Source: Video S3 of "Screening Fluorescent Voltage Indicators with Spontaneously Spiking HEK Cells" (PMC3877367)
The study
The authors made a clonal HEK 293 line stably expressing the sodium channel NaV1.3 and the inward rectifying potassium channel KIR2.1, without fluorescent selection markers, as a possible test bed for fluorescent voltage indicators. They characterise its electrical behaviour by patch clamp and voltage-sensitive dye imaging.

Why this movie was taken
It is a magnified view (60x water objective) of part of a confluent monolayer also filmed at low magnification. Cells are stained with the voltage-sensitive dye VF2.1.Cl. Greyscale is the time-averaged fluorescence, showing the stained cells. The overlay is the fluorescence change, from dark red (low voltage) to yellow (high voltage), weighted by the average image so that well-stained pixels are emphasised. Single panel, field of view 400 x 400 µm, room temperature. Recording was at 100 Hz and playback is slowed 5-fold; no clock or scale bar is visible in the frames shown, and it is not stated whether every recorded frame is included.

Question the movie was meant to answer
How is membrane voltage distributed across this field over time, and does the pattern relate to the visible arrangement of cells?

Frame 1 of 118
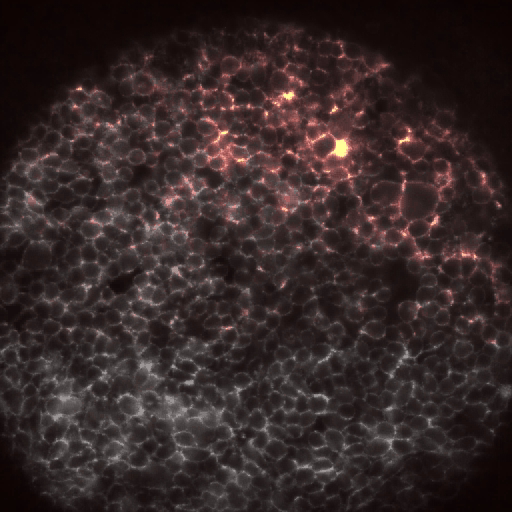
This confluent sheet of HEK 293 cells has been made excitable with two channels. KIR2.1 should hold each cell near the potassium equilibrium potential and so keep NaV1.3 available to open. A modest depolarisation then opens NaV1.3, and sodium influx drives the voltage up until the channels inactivate. KIR2.1 passes little outward current at depolarised voltages, so repolarisation probably begins slowly and speeds up as its block is relieved. HEK cells are known to couple through endogenous gap junctions, so current from a firing cell could recruit its neighbours. The movie tests whether cells fire independently or as a connected sheet.

VF2.1.Cl sits in the plasma membrane, outlining each cell as a ring, and brightens on depolarisation. The sheet is already electrically uneven: many adjoining cells on the side with the two unusually large cells show raised voltage along their borders, while cells on the opposite side show almost none despite clear staining. That contiguous region suggests shared excitation, but one frame cannot show whether it is spreading or recovering. The saturated, cell-sized body and smaller hot spots may be heavily stained or damaged cells, because the overlay is weighted by dye brightness, so they need not be the most depolarised or pacemakers.

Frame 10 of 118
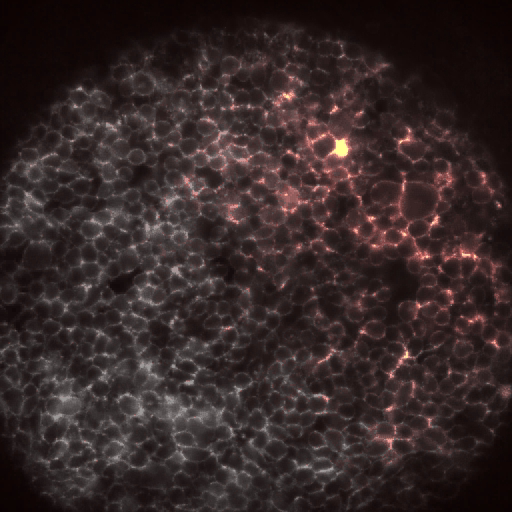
The depolarisation is travelling through the sheet as a wave, which answers the question frame 1 left open: the active region was both spreading and recovering. Beyond the two large cells, quiet cells fire in order of distance, first those nearest the active region, then cells several diameters farther along the same side. Their well-stained borders, dark in frame 1, now show raised voltage. This neighbour-to-neighbour order argues against independent firing. Probably gap-junction current lifts each resting cell to NaV1.3 threshold, and its sodium influx supplies the next.

Behind the wave, cells on the opposite flank lose their signal over the same interval, so they are repolarising, presumably as NaV1.3 inactivates and KIR2.1 regains control. Inactivated channels there would help keep the wave moving one way. Cells toward the middle brighten more weakly.

One hot spot among the recovering cells dims with them, so it probably reports voltage amplified by heavy staining. The cell-sized body remains saturated, so it stays uninterpretable.

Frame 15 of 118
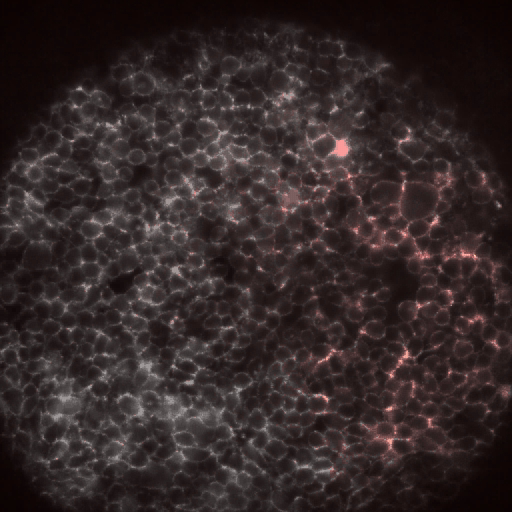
Recovery is now following the excitation across the sheet. Cells around the very bright body lose most of their raised voltage after the flank that recovered earlier. The two large cells come next and are already down to about half of their peak, so the cells repolarise in roughly the order they fired. Relief of KIR2.1 block probably drives this, and already recovered neighbours may hasten it by drawing current through gap junctions. Among the cells that fired later, those nearest the large pair begin to dim, while the farthest are only now reaching their peak.

The leading edge still advances, but modestly and with loss of strength: cells between the late-firing group and the opposite flank, toward the middle of the sheet, show a weak rise that shrinks over several cell diameters. It looks like current leaking into cells that do not fire fully. With the rear moving faster, the depolarised region shrinks.

The bright body, earlier called uninterpretable, fades along with its neighbours, so it is probably a heavily stained cell or cells following the sheet's voltage, its earlier decline hidden by saturation.

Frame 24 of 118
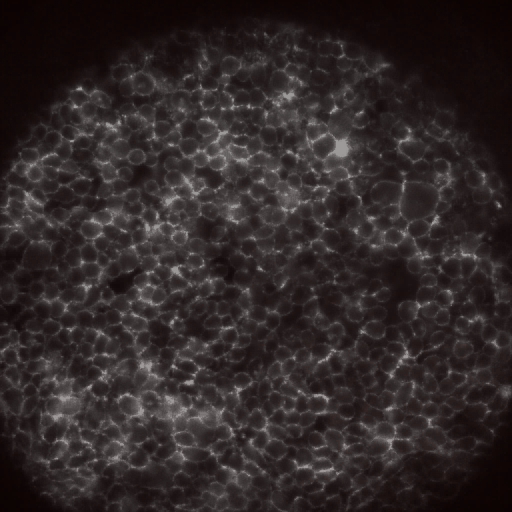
The visible sheet has returned almost entirely to low voltage, with KIR2.1 probably holding the cells near the potassium equilibrium potential. The earlier order of recovery is kept to the end. Cells around the heavily stained body repolarise first, then the two large cells and their neighbours, and last the late-firing group farther along, where faint signal lingers on the brightest borders. These last cells stay near their peak for a few frames and then decline over roughly ten, with a slow tail of about a fifth of their signal. A short plateau followed by a steadier fall is compatible with relief of KIR2.1 block, with recovered neighbours probably helping through gap junctions, but it does not single out that cause.

No full firing appears ahead of the late group: the weak rise in the cells between it and the opposite flank dies away there. The wave is therefore blocked along that band within the field, perhaps because the cells beyond are still refractory, although its outer part may continue past the edge of the view.

The heavily stained body, now without voltage signal, confirms that its staining and its voltage are separate. Resting voltage alone does not show that NaV1.3 has recovered from inactivation; another wave would.

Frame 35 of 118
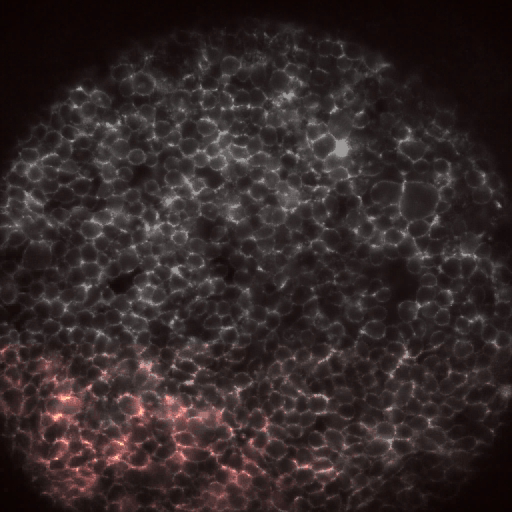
A second excitation has started in the flank opposite the two large cells, which was quiet in frame 1. After several near-resting frames, cells along that outer edge depolarise weakly and almost together, perhaps marginally first where the flank adjoins the late-firing region. Voltage then rises along the borders of dozens of adjoining cells and reaches neighbours nearer the middle. Because this starts at the edge of the view, the wave probably entered from unseen cells. The earlier wave curving back just outside the field would fit, since it was last seen beside this entry site, though a separate trigger there is possible.

The rise takes several frames and is graded across many cells. Gap-junction current probably pre-depolarises cells ahead of the front, and NaV1.3 then takes over in those reaching threshold. Cells bordering the late-firing group, which already rose weakly with the first wave, rise again, but the effect fades within a few cell diameters. The faint overlay signal farther into the late group is not matched by a rise in brightness and is probably colour spread by video compression. The brightest patches sit on heavily stained membrane, so they need not mark the highest voltage. Cells farther toward the first wave's starting side stay at rest.

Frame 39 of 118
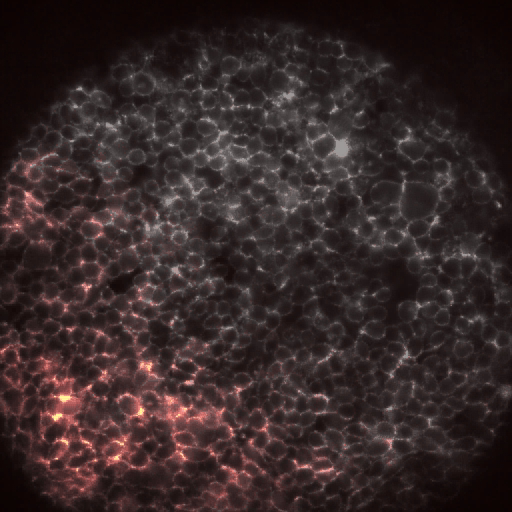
The second wave is now recruiting cells along the flank toward the first wave's starting side. Dozens of cells that were at rest depolarise within a few frames, their borders going from no voltage signal to a clear one. The order follows distance from the already active group: cells about 150 µm farther along fire roughly four frames later, and cells at the outer edge fire with their inner neighbours at the same level. This is how a broad front would travel through the visible sheet by local recruitment. If every 100 Hz sample is shown, it moves at about 4 mm/s here. Cells nearer the middle follow more weakly. Cells on both sides of a small dark gap depolarise, so that break does not stop the wave.

The cells that fired late in the first wave stay near low voltage, apart from those directly bordering the active flank, which rise weakly. They repolarised only some ten frames before this wave began, so NaV1.3 there is probably still partly inactivated, while longer-rested cells are re-excitable. Such one-way recruitment fits the suspected return of the first wave, though no closed circuit is visible. The first cells to fire in this wave stay depolarised, so recovery has barely begun.

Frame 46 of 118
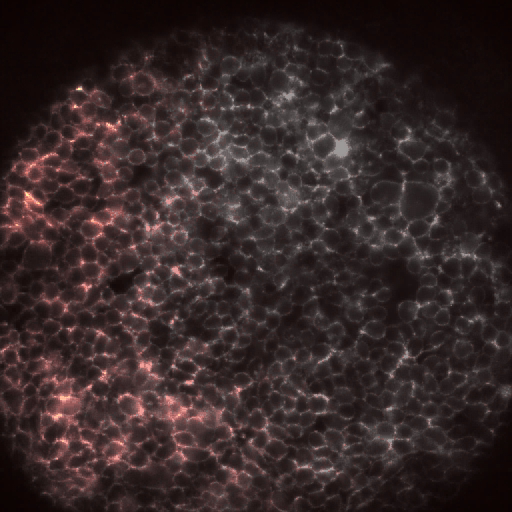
The second wave keeps advancing along the outer flank and is turning toward the first wave's starting side, while its earliest cells begin to repolarise. Resting cells beyond the active flank depolarise in order of distance, first a strip along the outer edge, then neighbours past it, where borders are just starting to show raised voltage. Cells nearer the middle follow more weakly, and those around the heavily stained body remain at rest. This order suits gap-junction current bringing each rested cell to NaV1.3 threshold.

Behind the front, the first group to fire dims gradually and by the last frame keeps about 60% of its peak, consistent with an early phase of repolarisation while KIR2.1 is still largely blocked. The cells bordering the late-firing group lose their weaker rise, and the late-firing group itself never joins in. That is expected if those cells are still refractory, although these frames do not test it directly.

Activity now heads back toward where the first wave was seen, in the same rotational sense. That supports re-entry around the sheet, although part of the return path was probably outside the view.

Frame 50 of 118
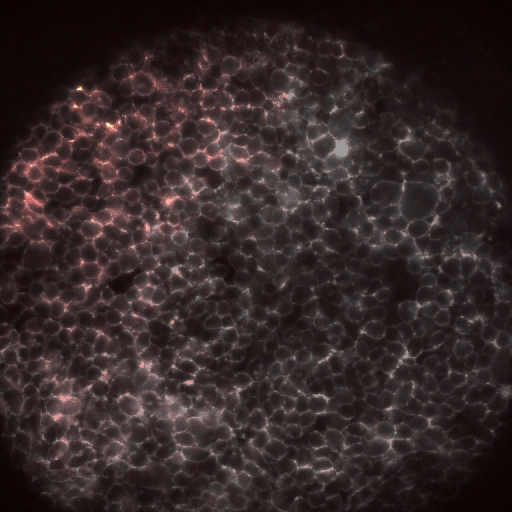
The second wave has now turned across the starting side of the first wave, re-exciting cells that have been at rest since it passed. Cells between the outer flank and the heavily stained body depolarise in order of distance, with the front advancing about four or five cell diameters and stopping just short of the body. These long-rested cells evidently regained enough available NaV1.3 to respond, the recovery that rest alone could not show. The body and the two large cells remain essentially at rest.

Behind the front, the first group to fire passes through the steeper part of its repolarisation, falling from about 60% to about a third of its peak, while the later-recruited flank dims less. Within that group, cells at the outer edge where the wave entered, and those beside the late-firing region, fade first. They were also the earliest to fire, by one to three frames, so recovery here still broadly follows firing order. Resting neighbours may also draw current through gap junctions and help unblock KIR2.1, but the pattern does not require it, and heavy staining exaggerates the patches where signal lingers.

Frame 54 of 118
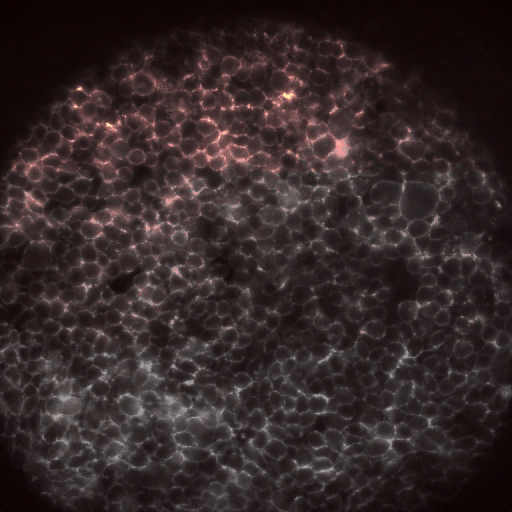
The second wave has reached the heavily stained body, re-exciting cells that also took part in the first wave. Cells leading up to the body depolarise in order of distance, those around it brighten gradually, and the body itself shows a clear rise only in the last frame. This fits gap-junction current charging each cell before NaV1.3 takes over, though the body's apparent suddenness may partly reflect the display threshold. The front has advanced roughly three to five cell diameters, and the two large cells ahead remain at rest.

Behind it, the first group to fire has returned to low voltage, and recovery is moving along the outer flank, where later-recruited cells now dim clearly. The front and rear thus travel in the same sense around the sheet.

On the middle-facing side of the active band, some cells hold only a partial depolarisation, about a third of what they reached in the first wave, and cells nearer the large pair stay at rest while the front passes them. The middle may therefore lie near the pivot of a rotating wave, where cells are depolarised by neighbours without firing fully, though lower excitability could also explain this.

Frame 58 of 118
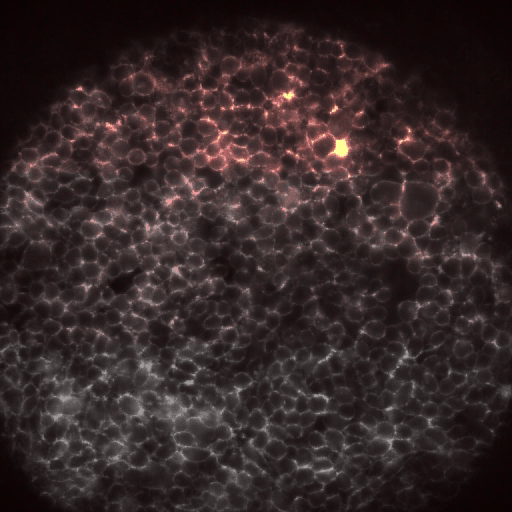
The second wave has passed the heavily stained body and reached the two large cells, re-exciting the region that was active in frame 1. The body rises to saturation over about two frames. Cells on its far side then depolarise, first a cell between it and the large pair and cells along the outer edge, next the two large cells, their shared border and the small cells just beyond. By the last frame the large pair is already nearly halfway to its peak, although the overlay makes this look fainter. Gap-junction current probably starts this rise, and NaV1.3 opening is likely under way.

Behind the front, the outer flank loses most of its signal in sequence, so recovery keeps following the order of recruitment there. Cells around the body remain depolarised.

Cells on the body's middle-facing side now climb too, some from a partial depolarisation they have held since the front passed the outer flank. The middle is therefore not disconnected: some of its cells rise in two steps, once with each side of the sheet. That still fits a pivot, and the wave's repeat of its earlier path strengthens the case for re-entry, though repeated outside triggering would look similar.

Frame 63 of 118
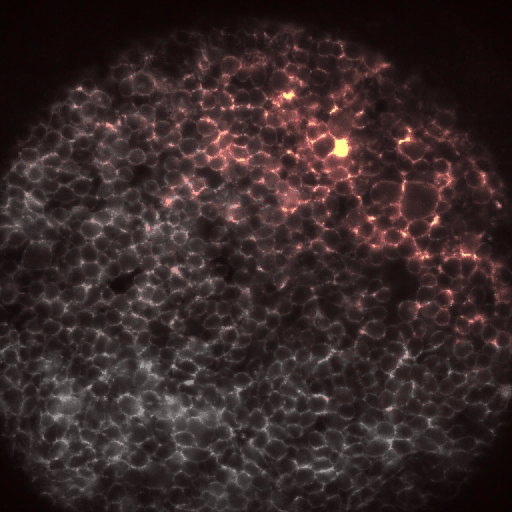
The second wave has fully re-excited the two large cells and moved into the region where the first wave's late-firing cells lie. The large cells rise from about half to nearly full signal over these frames, alongside their small neighbours. Their size causes no obvious delay, perhaps because extra membrane to charge comes with more NaV1.3 and more junctions. The front then recruits the row of cells beyond them and continues about five cell diameters past a dark gap. Cells on the gap's inner and outer sides rise at the same time, so the gap neither delays nor diverts the wave; the inner cells only look fainter, probably because they are weakly stained.

Cells between the body and the middle also fire strongly, so the wave spreads inward as well as around; those cells were late to reach threshold rather than inexcitable. Deeper middle cells rise less and more slowly.

Behind, the outer flank has almost completely repolarised and cells nearer the body are starting to dim, so the rear follows the front in the same direction.

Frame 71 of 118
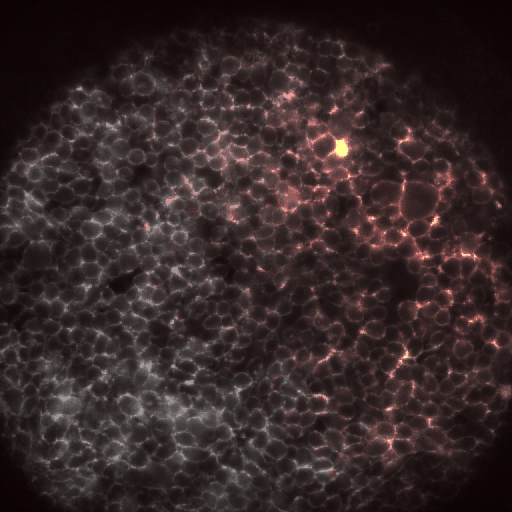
The second wave sweeps on through the late-firing region of the first wave, and these cells now fire clearly. From the front beyond the two large cells, excitation advances roughly six or seven cell diameters, with borders near the dark gap rising first and those farther on following over several frames. Cells on both sides of the gap reach their peak together. The late-firing cells had stayed near low voltage while the opposite flank fired, and their full response now shows that enough NaV1.3 has since recovered. Past them, toward that flank, the rise becomes progressively weaker from cell to cell.

Behind the front, cells between the outer flank and the heavily stained body repolarise. Their decline is gradual at first, and one bright patch then fades abruptly, although saturation may hide its earlier fall. Middle-facing cells recruited late keep more signal, as do the two large cells, so recovery again largely follows firing order. The body is still saturated, so its own recovery cannot be judged. This second passage over the same path strengthens the re-entry interpretation without showing a closed circuit.

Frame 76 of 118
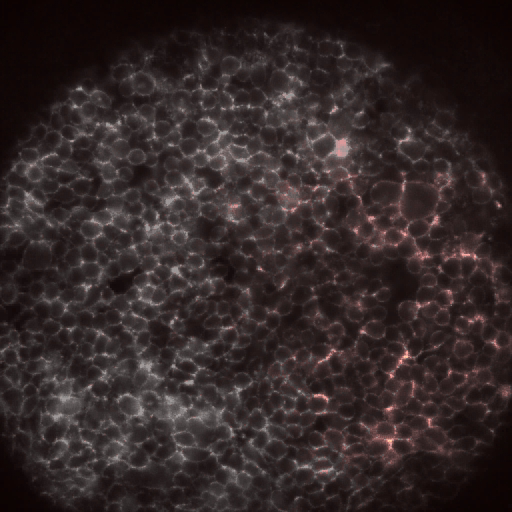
Recovery now overtakes the heavily stained body and is spreading into the cells ahead. The body leaves saturation and loses most of its signal over about four frames, alongside the cells around it. This fits repolarisation as KIR2.1 unblocks and recovered neighbours draw current through gap junctions. The body's fall with its neighbours confirms that it follows the sheet's voltage, with saturation having hidden the start of its decline. Some middle-facing cells, recruited late, keep patches of signal after cells on the outer side have recovered, so firing order still broadly sets recovery order.

The two large cells drop from about three quarters to about half of their peak, while the farthest late-firing cells are only now at their peak. The front barely advances as a full response: cells in the band between the late-firing group and the flank where this wave began rise to an intermediate level, weaker with distance, and the rise stops there. The excitation is blocked along that band, probably because the cells beyond repolarised only recently.

The sheet now closely repeats its state around frame 16, 60 frames earlier. This similar sequence suits a rotating wave, but a regular outside trigger could produce it too.

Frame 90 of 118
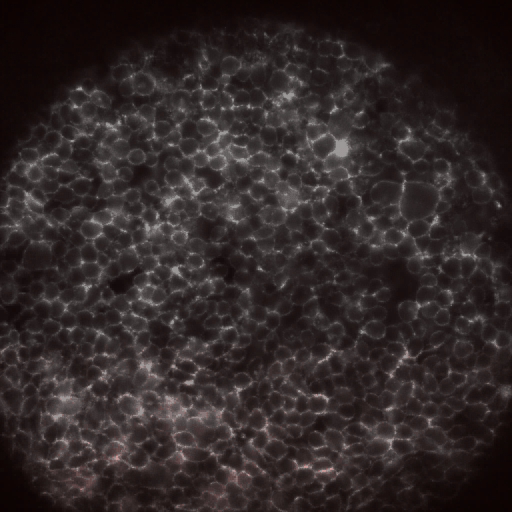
The sheet finishes repolarising almost everywhere and then begins a third depolarisation. Recovery keeps its earlier order: signal goes from the heavily stained body, then fades around the two large cells, and last in the late-firing region, where a few well-stained borders hold a trace. Each group takes roughly ten frames to lose most of its signal, again compatible with relief of KIR2.1 block.

After a few quiet frames, cells in the flank where the second wave began depolarise faintly near the outer edge. The rest in between is not complete: cells at that edge, in the band between this flank and the late-firing group, still appear partly depolarised from the previous passage when the new rise begins there. That links the end of one wave to the start of the next in space and time. Farther into the late-firing group, faint overlay signal is not matched by rising brightness and is probably a compression effect.

This restart comes about 59 frames after the second wave's, so activity is nearly periodic. If the wave is re-entrant, its return path probably runs just outside the view past this band; a regular trigger there remains possible. The signal is still too weak to show NaV1.3 firing.

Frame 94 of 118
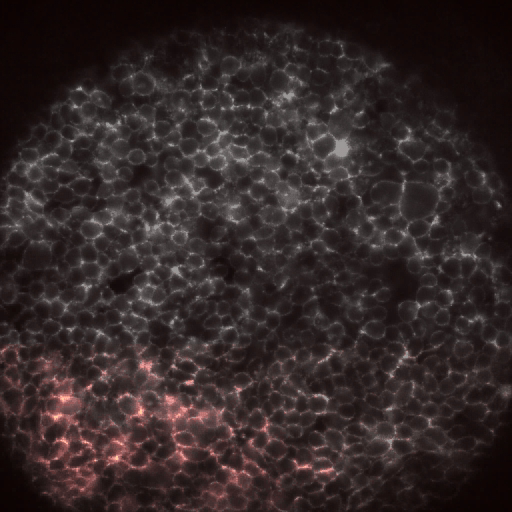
The third depolarisation has become a full excitation of the flank where the second wave began, which settles the earlier doubt: enough NaV1.3 has recovered in these cells for them to fire again. Signal strengthens first in the cells near the outer edge. It then rises over about four frames through cells closer to the middle, and cells farther along the flank, toward the first wave's starting side, join last. The rise is graded and shared by dozens of neighbours, as expected if gap-junction current charges them before their own sodium influx takes over.

The late-firing group, which repolarised most recently, does not fire. Only the cells bordering the active flank rise with it, more weakly with each cell diameter, so the leading wave is blocked in that direction and free to move in the other. Refractory NaV1.3 is the likely reason. The straight border of the overlay toward the middle is a compression effect: brightness grades smoothly across it, and cells just beyond it are already starting to depolarise, while the rest of the middle is at rest.

The same entry site, order and near-regular interval fit a circulating wave returning from just outside the view, though a rhythmic trigger there would look alike.

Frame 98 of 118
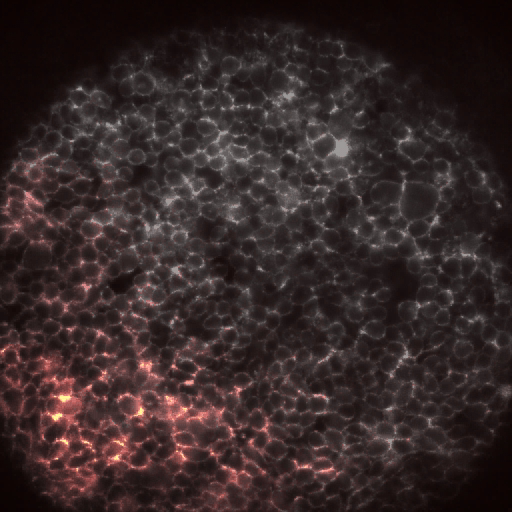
The third wave is now recruiting the outer flank toward the first wave's starting side, closely repeating what the second wave did 59 frames earlier. Dozens of resting cells depolarise within about four frames, in order of distance from the active group, and cells at the far outer edge fire with their inner neighbours rather than ahead of them. Excitation spans roughly eight cell diameters, faster than near the heavily stained body. If every 100 Hz sample is shown, it moves at about 4 mm/s here, against about 1.3 mm/s there. The faster flank probably reflects a broad, nearly straight front, while the slower stretch is where the wave turns; local differences in coupling could also contribute.

Cells on both sides of the small dark gap rise, more weakly toward the middle. The first group strengthens and shows no repolarisation. The late-firing group stays near low voltage, apart from the cells bordering the active flank, consistent with NaV1.3 still recovering.

This repeat strengthens the case for a stable circulating path, but cannot exclude rhythmic triggering outside the view.

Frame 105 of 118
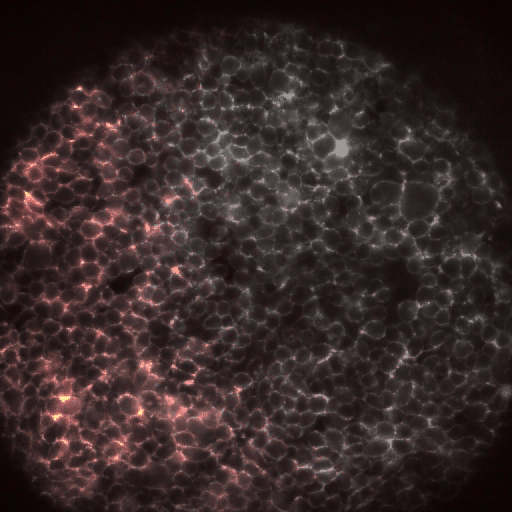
The third wave is turning along the outer flank toward the first wave's starting side, while the cells it excited first begin to repolarise. Resting cells at the outer edge depolarise about four or five cell diameters ahead of the earlier front within roughly three frames. Neighbours toward the middle follow over the next few, including well-stained cells past the small dark gap. By the last frame the next cells show only a faint rise, probably gap-junction current charging them before NaV1.3 takes over. The heavily stained body and the two large cells remain at rest.

Behind the front, the first group dims slowly to about 70% of its peak, consistent with KIR2.1 still being largely blocked. The cells between it and the late-firing group lose most of their weaker signal. They rise to an intermediate level with each side of the band, so they are depolarised twice in every cycle without a full response, as expected of cells fed by current from neighbours on both sides. The late-firing group itself does not fire.

The sheet now nearly matches its state 59 to 60 frames earlier, so path and timing have repeated. That fits stable re-entry, though rhythmic triggering outside the view would look similar.

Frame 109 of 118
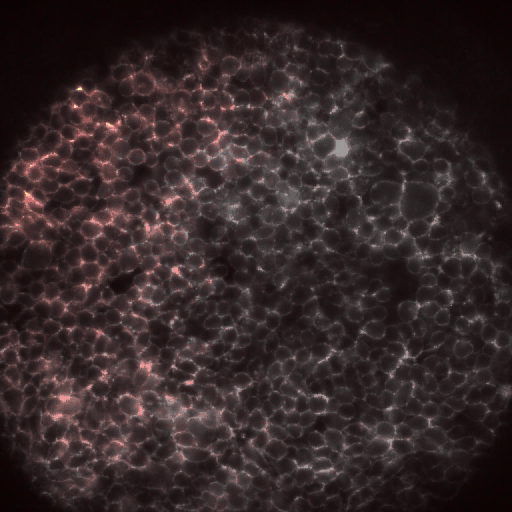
The third wave is crossing back over the first wave's starting side, while its earliest cells go through the steeper part of repolarisation. Cells between the outer flank and the heavily stained body depolarise in order of distance, over about four or five cell diameters. A well-stained patch just short of the body rises last; the body and the two large cells remain at rest. The newly fired cells had repolarised by about frame 76, so some 30 frames at low voltage were evidently enough to restore available NaV1.3.

Behind the front, the first group falls from about 70% to 40% of its peak over these four frames. Cells where the wave entered and those beside the late-firing region fade first, and they were also the earliest to fire, so recovery broadly follows firing order. Current drawn by resting neighbours may contribute but is not needed to explain it. The later-recruited flank dims less.

This repeats frames 49 to 50. If every 100 Hz sample is shown, the cycle lasts about 0.6 s. That steadiness suits re-entry but does not exclude rhythmic triggering.

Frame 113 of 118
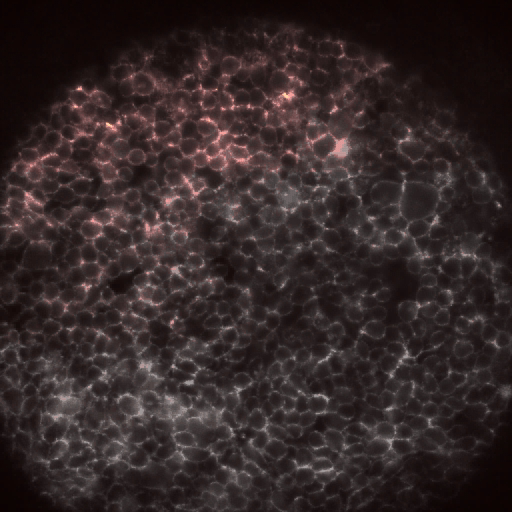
The third wave has reached the heavily stained body, 59 frames after the second wave reached it. The front crosses about four or five cell diameters: the well-stained patch short of the body strengthens steadily, cells along the nearby outer edge follow, and the body and the cell beside it rise clearly only in the last frame. Their late, abrupt rise repeats too, fitting gap-junction charging followed by NaV1.3 opening, with display threshold perhaps sharpening it. If every 100 Hz sample is shown, the front moves at roughly 1.3 mm/s here, about a third of its speed along the outer flank. The two large cells remain at rest.

Behind it, the first group nearly finishes repolarising and the neighbouring flank begins to fade, as expected if KIR2.1 unblocks in sequence. Cells toward the middle hold a partial depolarisation of about a third of their full response beside the passing front, as they did in the last cycle. Since they rose further once the wave had come round, they respond to activity on both sides, which suits cells near a pivot better than inexcitable ones. Such reproducible timing suits a stable circuit but also a regular outside trigger.

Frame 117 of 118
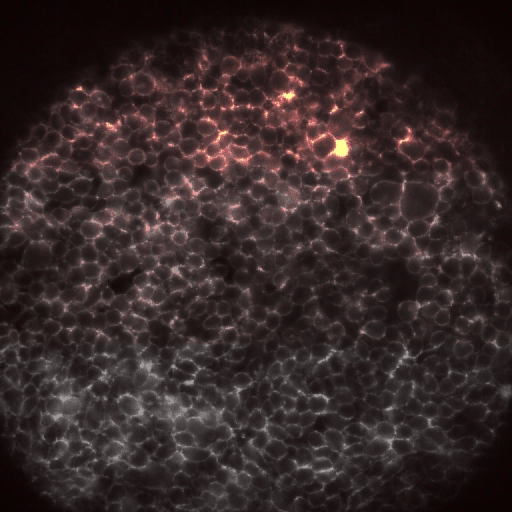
The third wave passes the heavily stained body and reaches the two large cells, matching frame 58 one 59-frame cycle later. The body climbs to saturation within about two frames, then the cell between it and the large pair fires clearly. The large pair and cells along the outer edge are already rising, the pair to over a third of its peak, although the overlay makes this look faint. Gap-junction charging is probably giving way to NaV1.3 opening there. Middle cells rise further from their partial depolarisation. The straight line where their overlay signal stops is a compression effect, but the rise itself is real and grades smoothly across it.

Behind the front, the outer flank loses most of its signal while cells around the body stay depolarised, so recovery still follows recruitment.

Over the movie, voltage follows the passing wave more than visible cell arrangement: gaps and large cells barely alter it, and staining mainly exaggerates hot spots. The sheet behaves as a coupled excitable medium turning about a weakly responding middle. Re-entry is the likeliest source, but the unseen part of the return path leaves rhythmic triggering possible.

